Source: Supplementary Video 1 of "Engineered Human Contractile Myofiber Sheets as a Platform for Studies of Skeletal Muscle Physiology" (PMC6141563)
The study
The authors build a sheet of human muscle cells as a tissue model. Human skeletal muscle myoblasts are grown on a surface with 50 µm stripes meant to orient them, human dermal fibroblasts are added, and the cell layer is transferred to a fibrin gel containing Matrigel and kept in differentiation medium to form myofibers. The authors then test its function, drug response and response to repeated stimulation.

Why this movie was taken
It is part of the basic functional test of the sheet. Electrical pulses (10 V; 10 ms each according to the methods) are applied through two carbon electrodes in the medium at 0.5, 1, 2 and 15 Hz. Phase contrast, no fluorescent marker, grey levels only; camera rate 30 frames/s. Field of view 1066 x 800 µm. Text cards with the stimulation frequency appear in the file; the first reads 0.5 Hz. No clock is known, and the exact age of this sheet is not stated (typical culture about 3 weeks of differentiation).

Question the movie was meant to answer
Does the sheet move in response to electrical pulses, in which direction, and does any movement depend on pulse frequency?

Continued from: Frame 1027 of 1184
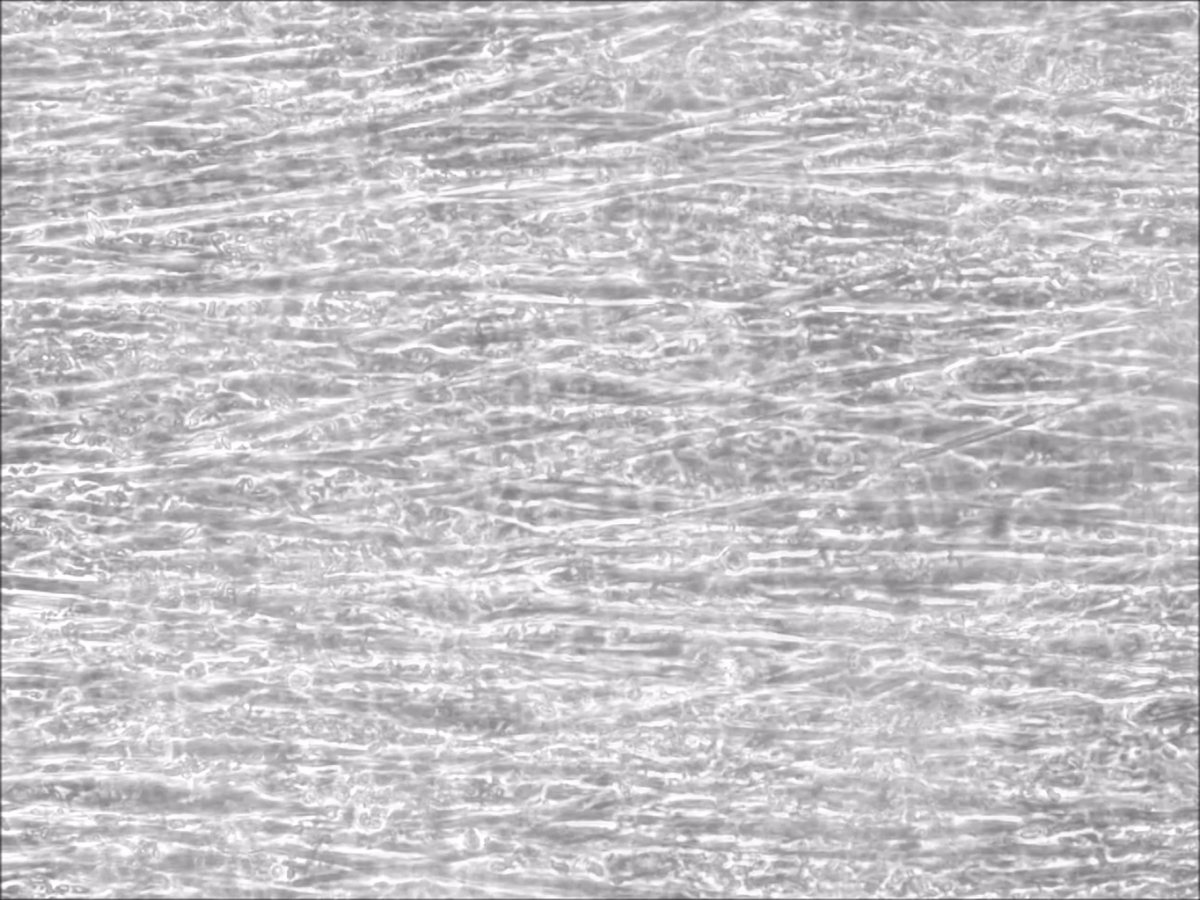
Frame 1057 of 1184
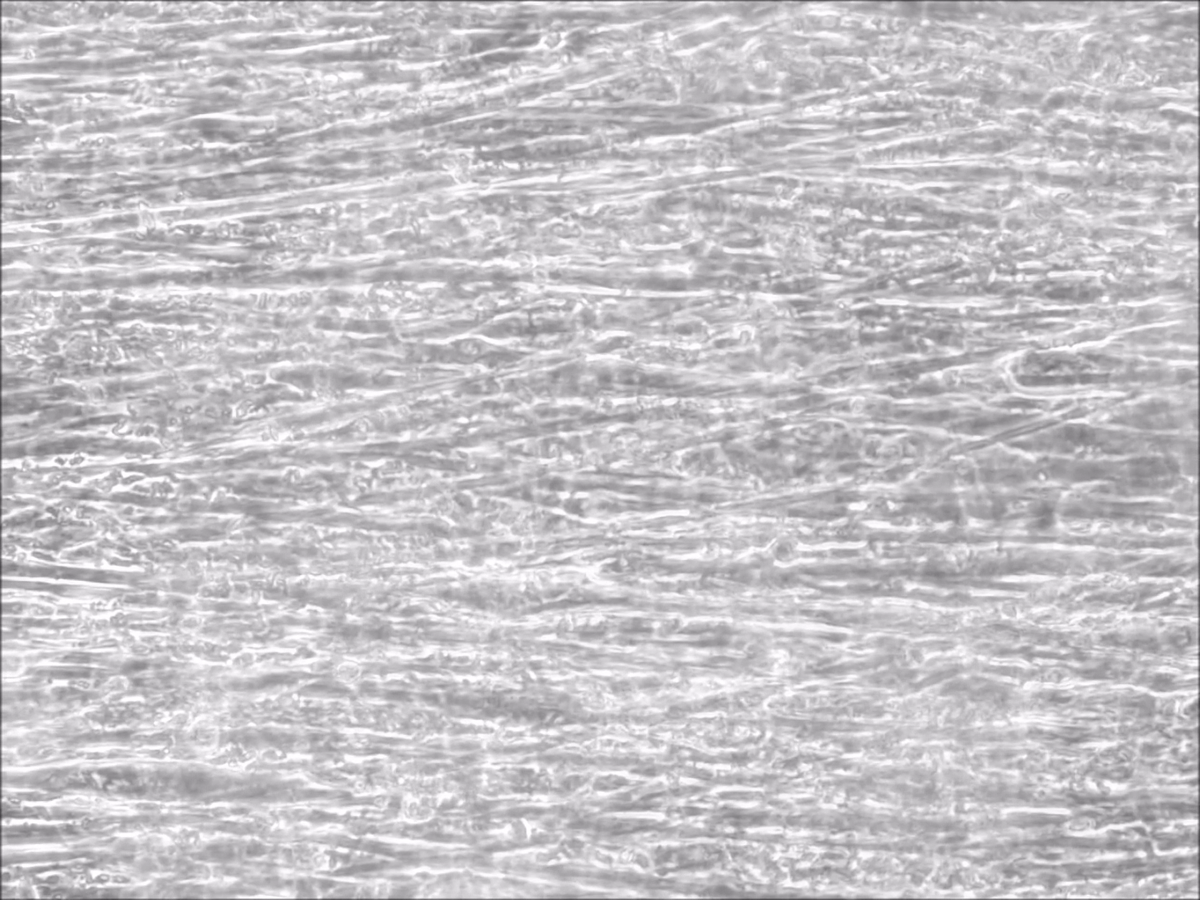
The myofibers begin to relax from the fused contraction. The sheet holds its length, reaching about 185 µm from rest, until about frame 1045, then slides back along the fiber axis, covering 11 µm by frame 1051 and about 43 µm by frame 1057. The slide starts slowly and accelerates to roughly 200 µm/s, like the start of a twitch relaxation and unlike a twitch upstroke, which covers about 80 µm in 0.1 s. A simple account is that the pulses ended, calcium release stopped, and SERCA began clearing calcium while the stretched gel pulled the detaching fibers back.

The contraction was held for about 2.6 s from first pull to release, with about 2 s of near-plateau and no decline. Fatigue would bring a gradual sag during stimulation, so this rather abrupt turn after a steady hold points to the end of pacing, although no pulse marker confirms it.

Fibers and round cells across the field move almost equally, so the sheet stays coupled. The hooked outline near the edge moves back with them. The slide is still under way.

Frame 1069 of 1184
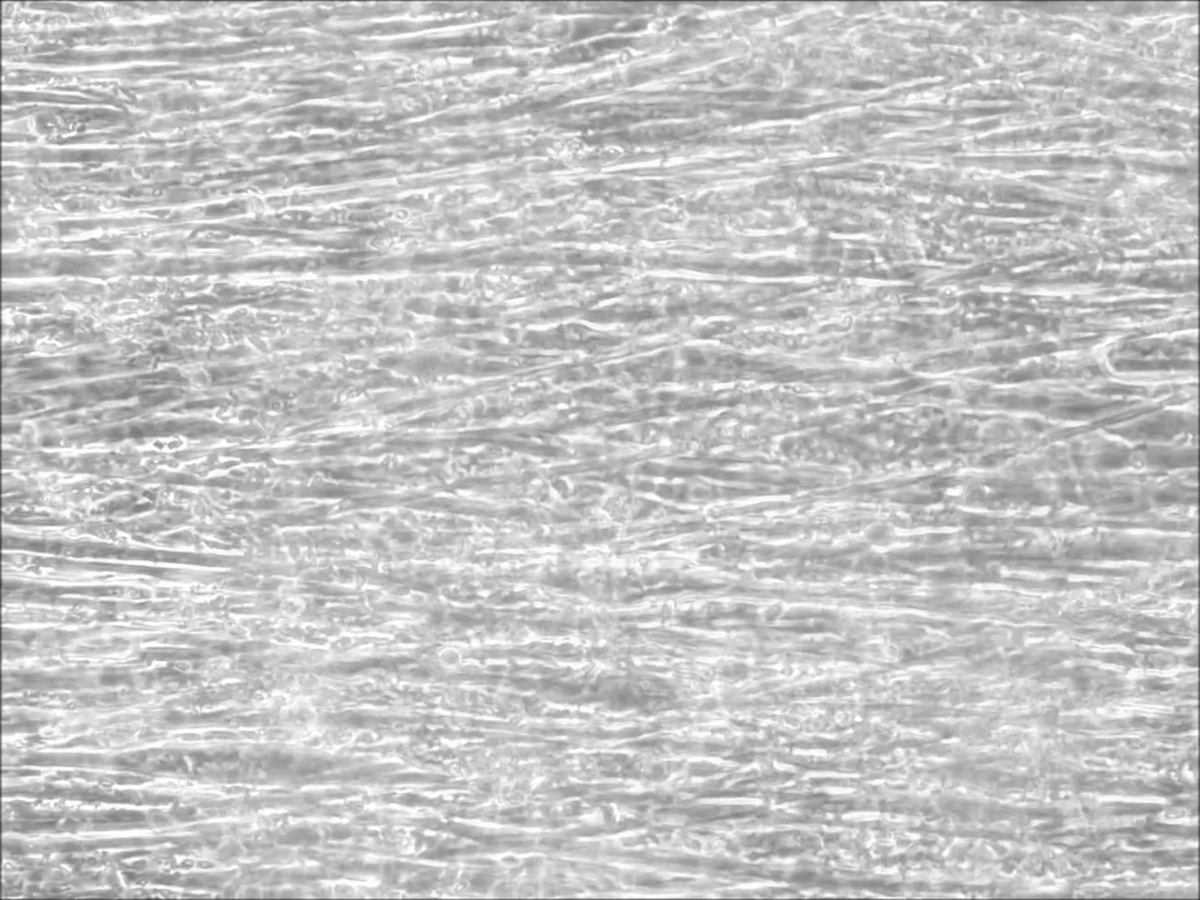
The myofibers are now well into relaxing from the fused contraction, and the elastic sheet is recoiling. Fibers and round cells slide another 89 µm the same way along the fiber axis in 0.4 s, fastest around frames 1057–1063 (more than 200 µm/s), then progressively slower, though still moving. This speeding up and slowing down argues against steady dish drift.

The return so far totals about 133 µm, more than the 83–98 µm of a single twitch, so the plateau held summed shortening, as closely spaced pulses would produce. The recoil also runs faster than a twitch relaxation, which peaks near 180 µm/s, probably because a more stretched gel pulls harder as crossbridges detach.

The slowing fits calcium clearance nearing completion as elastic tension runs down. About 13 µm of sideways drift reverses with the slide; roughly 50 µm remain to full recovery.

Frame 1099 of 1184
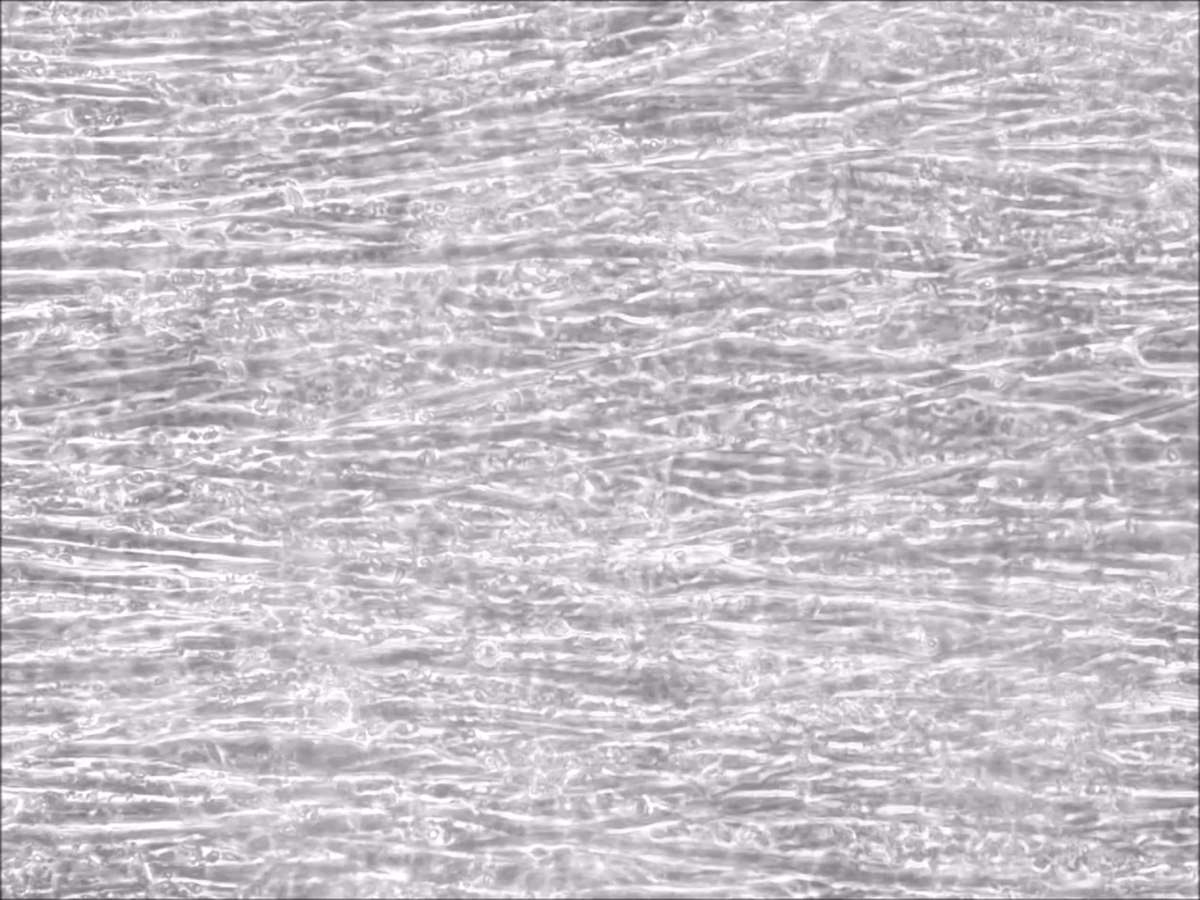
The myofibers have relaxed most of the way from the fused contraction, as the elastic sheet eases back along the fiber axis. Fibers and round cells recover another 33 µm together in 1 s, ever more slowly: about 13 µm by frame 1074, then roughly 10, 5 and 3 µm per step, and barely 1 µm by the end. This decay probably reflects SERCA removing the last calcium and viscoelastic recoil of the gel, which motion cannot separate.

The return now totals about 165 µm of the 185 µm by which the plateau lay beyond the rest seen at the start of this clip. That makes slow drift unlikely and strongly supports a largely reversible tetanus. About 19 µm, or a tenth, is still unrecovered after 1.8 s, whereas a twitch is within that fraction in about 0.7 s. Pulses 67 ms apart would leave no time to lengthen.

Most neighbouring fibers and cells keep their spacing, with no wide tear. A few spots do not regain their earlier appearance: the hooked outline beside the fork remains, and a rounded bright patch lies among fibers elsewhere. They could be a slipped or broken fiber, or a change of focal depth.

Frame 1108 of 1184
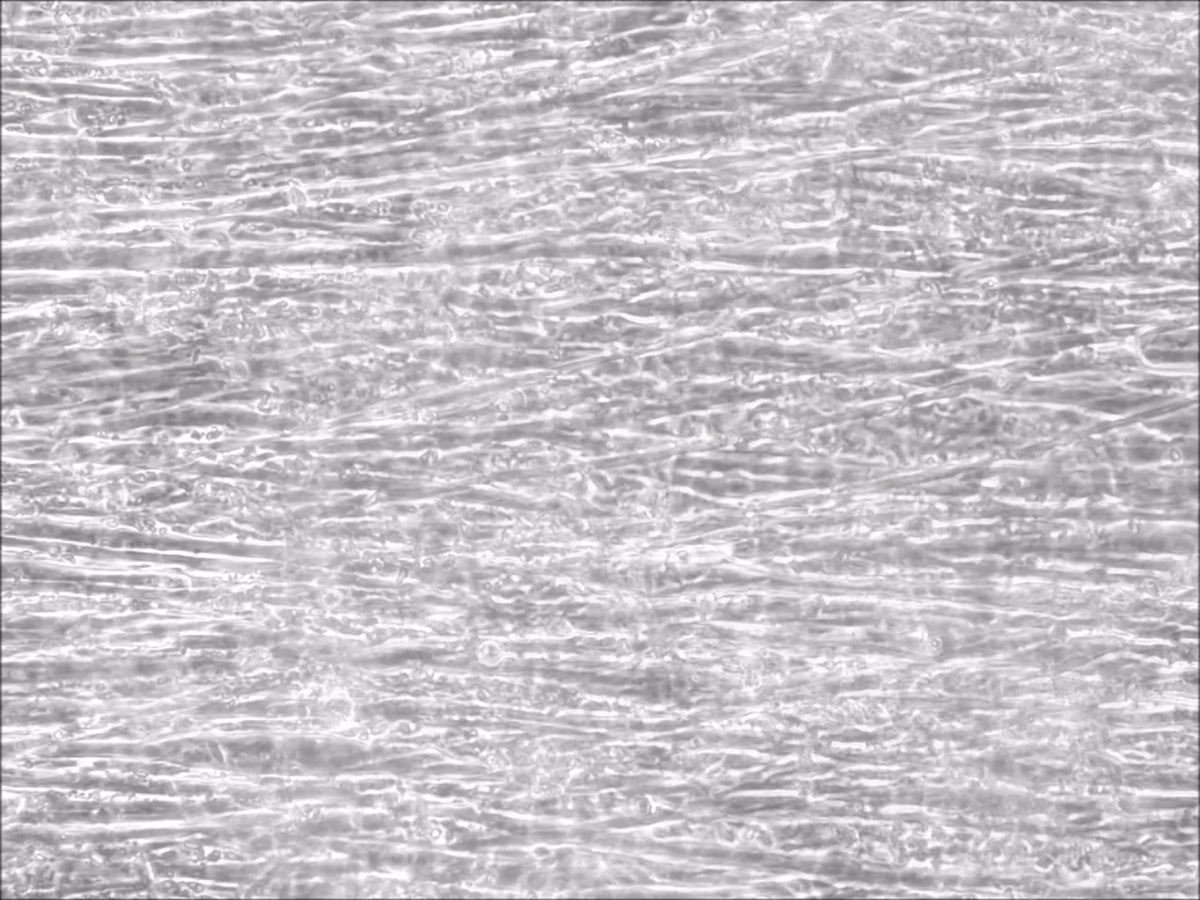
The myofibers are quiet but not yet fully relaxed after the fused contraction. Over these nine frames (0.3 s) fibers and round cells shift together by about 2 µm along the fiber axis, still in the relaxing direction, leaving the sheet about 17 µm, or a tenth of the plateau displacement, from its rest at the start of this clip. A movement this slow, two seconds after release, is probably viscoelastic recoil of the gel and matrix more than active calcium clearance, though motion cannot exclude a little remaining crossbridge tension.

No new pull appears. If 15 Hz pulses were still arriving, four or five would have fallen in this window, so stimulation has probably ended; no pulse marker confirms this. Most neighbouring fibers and cells keep their spacing, apart from the hooked outline that persists near the edge. Whether the fibers can twitch normally again remains untested here.

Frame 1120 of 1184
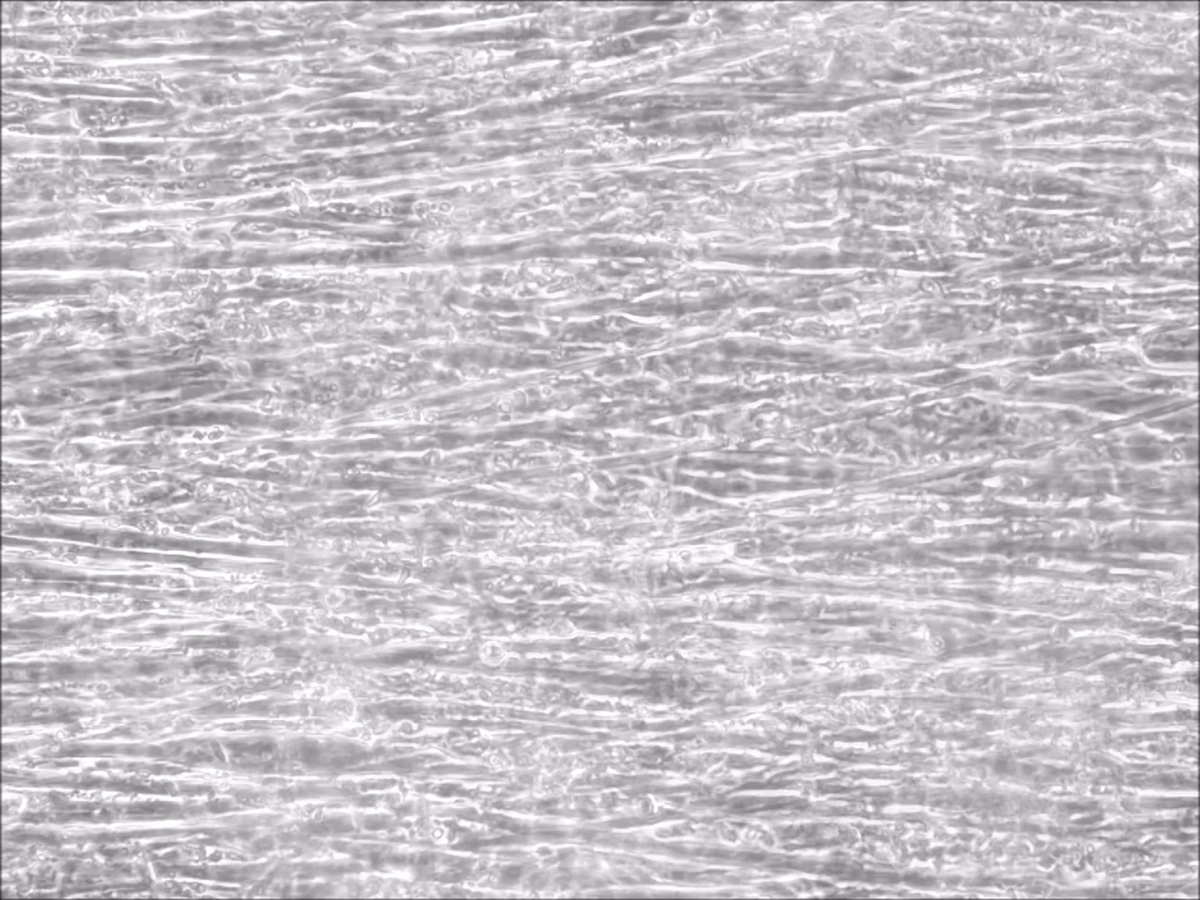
The myofibers stay quiet, with the sheet still settling after the fused contraction. Fibers and round cells drift together by about 2 µm along the fiber axis in 0.4 s, in the relaxing direction and at a fairly even pace, leaving about 15 µm to the resting position. The amount is small, but it continues the shift of the previous interval, so a slow tail is more likely than flicker. About 2.5 s after relaxation began, viscoelastic recoil of the fibrin-Matrigel gel and matrix is the likelier cause; slow loss of residual crossbridge tension remains possible.

No new pull appears, and the quiet since frame 1099 now spans about 0.7 s, enough for roughly ten pulses at 15 Hz. That strengthens the reading that stimulation has stopped and that the long shortening depended on it. Apart from the hooked outline near the edge, fibers keep their spacing, though their ability to contract again is still untested here.

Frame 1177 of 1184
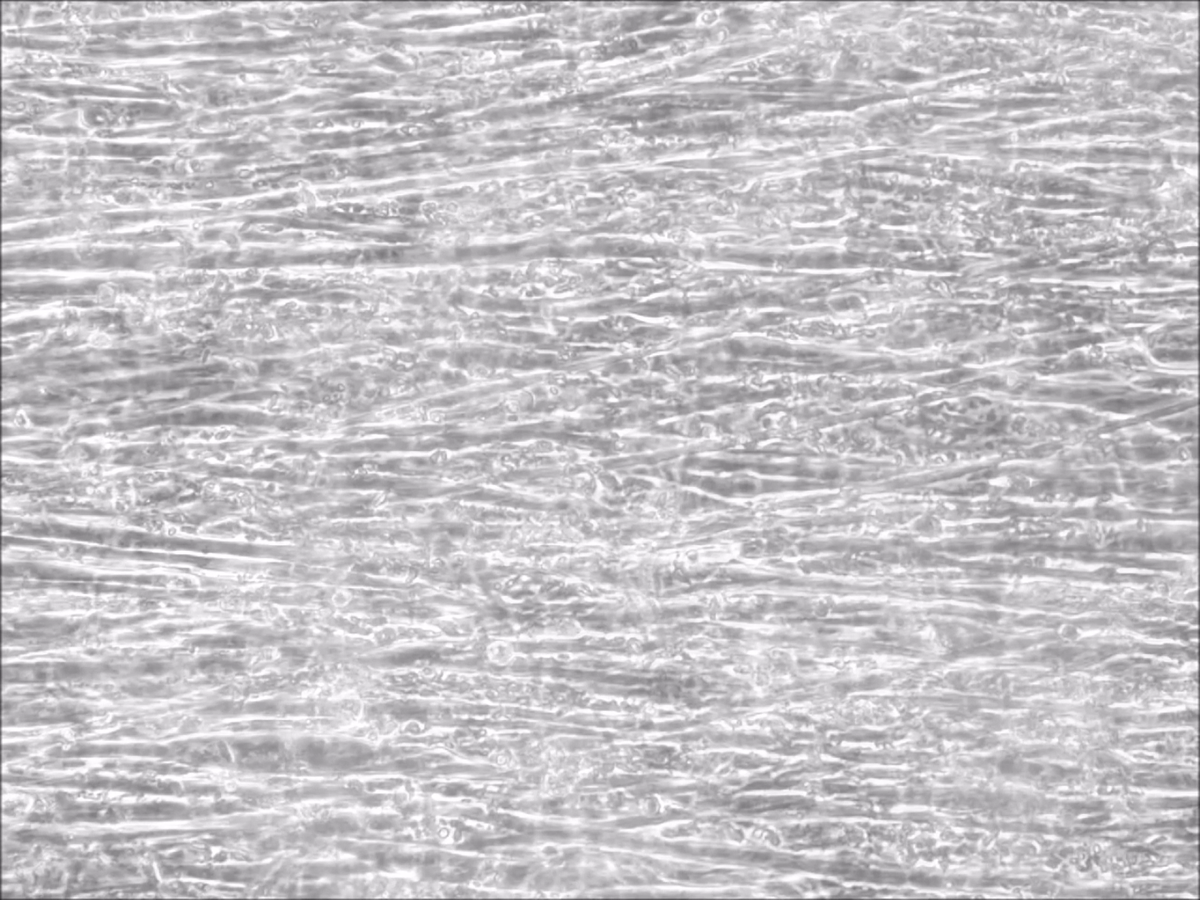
The myofibers remain quiet, while the sheet continues a very slow settling after the fused contraction. Fibers and round cells creep together about 6 µm along the fiber axis in 1.9 s, still in the relaxing direction, with about 3 µm before frame 1147 and 3 µm after it, so settling has not quite ended. With the tail running beyond 4 s after release, viscoelastic recoil of gel and matrix is likelier than calcium clearance.

The total return is about 176 of 185 µm, or 95%. The remaining 9 µm, plus about 2 µm of sideways offset, is similar to what the 2 Hz clip left when it ended, so it is probably more unfinished tail than lasting contracture. The hooked outline beside the fork and a few other local spots still look different from before the tetanus, so the recovery of the sheet as a whole may hide a little local slippage or damage.

No new pull appears, fitting ended stimulation and no spontaneous beating. Axial, frequency-dependent shortening is well supported, with separate twitches at 0.5 and 1 Hz, rippled summation at 2 Hz and a smooth plateau at 15 Hz. Recovery of normal twitching after tetanus is untested.

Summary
Aligned human myofibers, coupled to one another and to a soft gel, turn electrical pulses into axial shortening. Calcium release is presumably the trigger, and SERCA with elastic recoil the reset; neither was measured here. At 0.5 Hz four twitches start near frames 121, 181, 241 and 301, moving the sheet 95, 89, 85 and 83 µm in about 0.2 s and relaxing in about 0.7 s plus a slow tail. At 1 Hz four twitches start near frames 427, 457, 487 and 517 and peak 95 to 84 µm from rest, each restarting from about 8 µm of unrelaxed shortening. At 2 Hz (frames 663–797) eight contractions sum: the peak rises from 98 to 119 µm by the third and sags to 101 µm, and the sheet falls back only to 64–87 µm between pulses, an unfused tetanus. At 15 Hz the fibers pull from frame 967 at twitch speed but keep going, hold about 2 s while creeping to 185 µm (frames 985–1045), and then return by 176 µm. The sheet starts every clip at the same rest to within about 1 µm, so the dish apparently did not shift and recovery between clips was complete, unless the clips were aligned in editing.

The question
Yes. The sheet moves along its fiber axis, toward one side on contraction and back on relaxation. Sideways drift is under 10 µm in isolated twitches, about 12 µm at 2 Hz and 25 µm in tetanus. Frequency matters: contraction intervals match 0.5, 1 and 2 Hz, and the text cards name each frequency, including "Twitch → Tetanus [2.0 Hz]" and "Tetanus [15 Hz]". Tetanus moves the sheet about 1.9 times as far as a twitch; in other engineered human muscle, tetanic force is about 3.5 times twitch force (PMC4337710), but displacement is not force. The sheet is still before each train, so it does not beat spontaneously in those seconds. No pulse marker and no unstimulated control are shown, and two frames per 15 Hz pulse could hide a small ripple. Another movie of the study is a useful control: under ryanodine at 1 Hz, movement falls from about 20 µm to about 1 µm within minutes, which supports ryanodine-receptor calcium release as the cause.

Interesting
First, nearly all cells translate together. Axial strain inside the field is only a few tenths of a percent while the sheet moves 95–185 µm, and displacement varies by about a tenth across the fibers. The field probably lies off the sheet's mechanical centre, pulled by fibers elsewhere, or its own fibers contract weakly. I am sure of the translation, not its cause. Strain mapping across the whole sheet, with calcium imaging, would locate the active fibers.

Second, the 2 Hz train sums and then sags, and twitch peaks also decline by about a tenth over four pulses at 0.5 and 1 Hz, recovering after rest. Sag in fast-twitch muscle is linked to shorter twitches that impair summation (PMC5358005), but fatigue or smaller calcium release is possible here; confidence is moderate. Longer trains with force and calcium recording would separate them. Settling also continues for over 4 s after tetanus, probably from gel viscoelasticity; passive stretch with myosin blocked would test this.

Third, a hooked outline beside a fiber fork near one edge emerges during the tetanus (about frames 981–1041), travels with the sheet and remains at the end, and a few other spots also look changed. No such lasting change follows the 2 Hz train. It may be a fiber that slipped or tore under the larger load, or a strand brought into focus. I am confident that the appearance changed, not that it is damage. Focal stacks and membrane or viability staining before and after tetanus would decide.

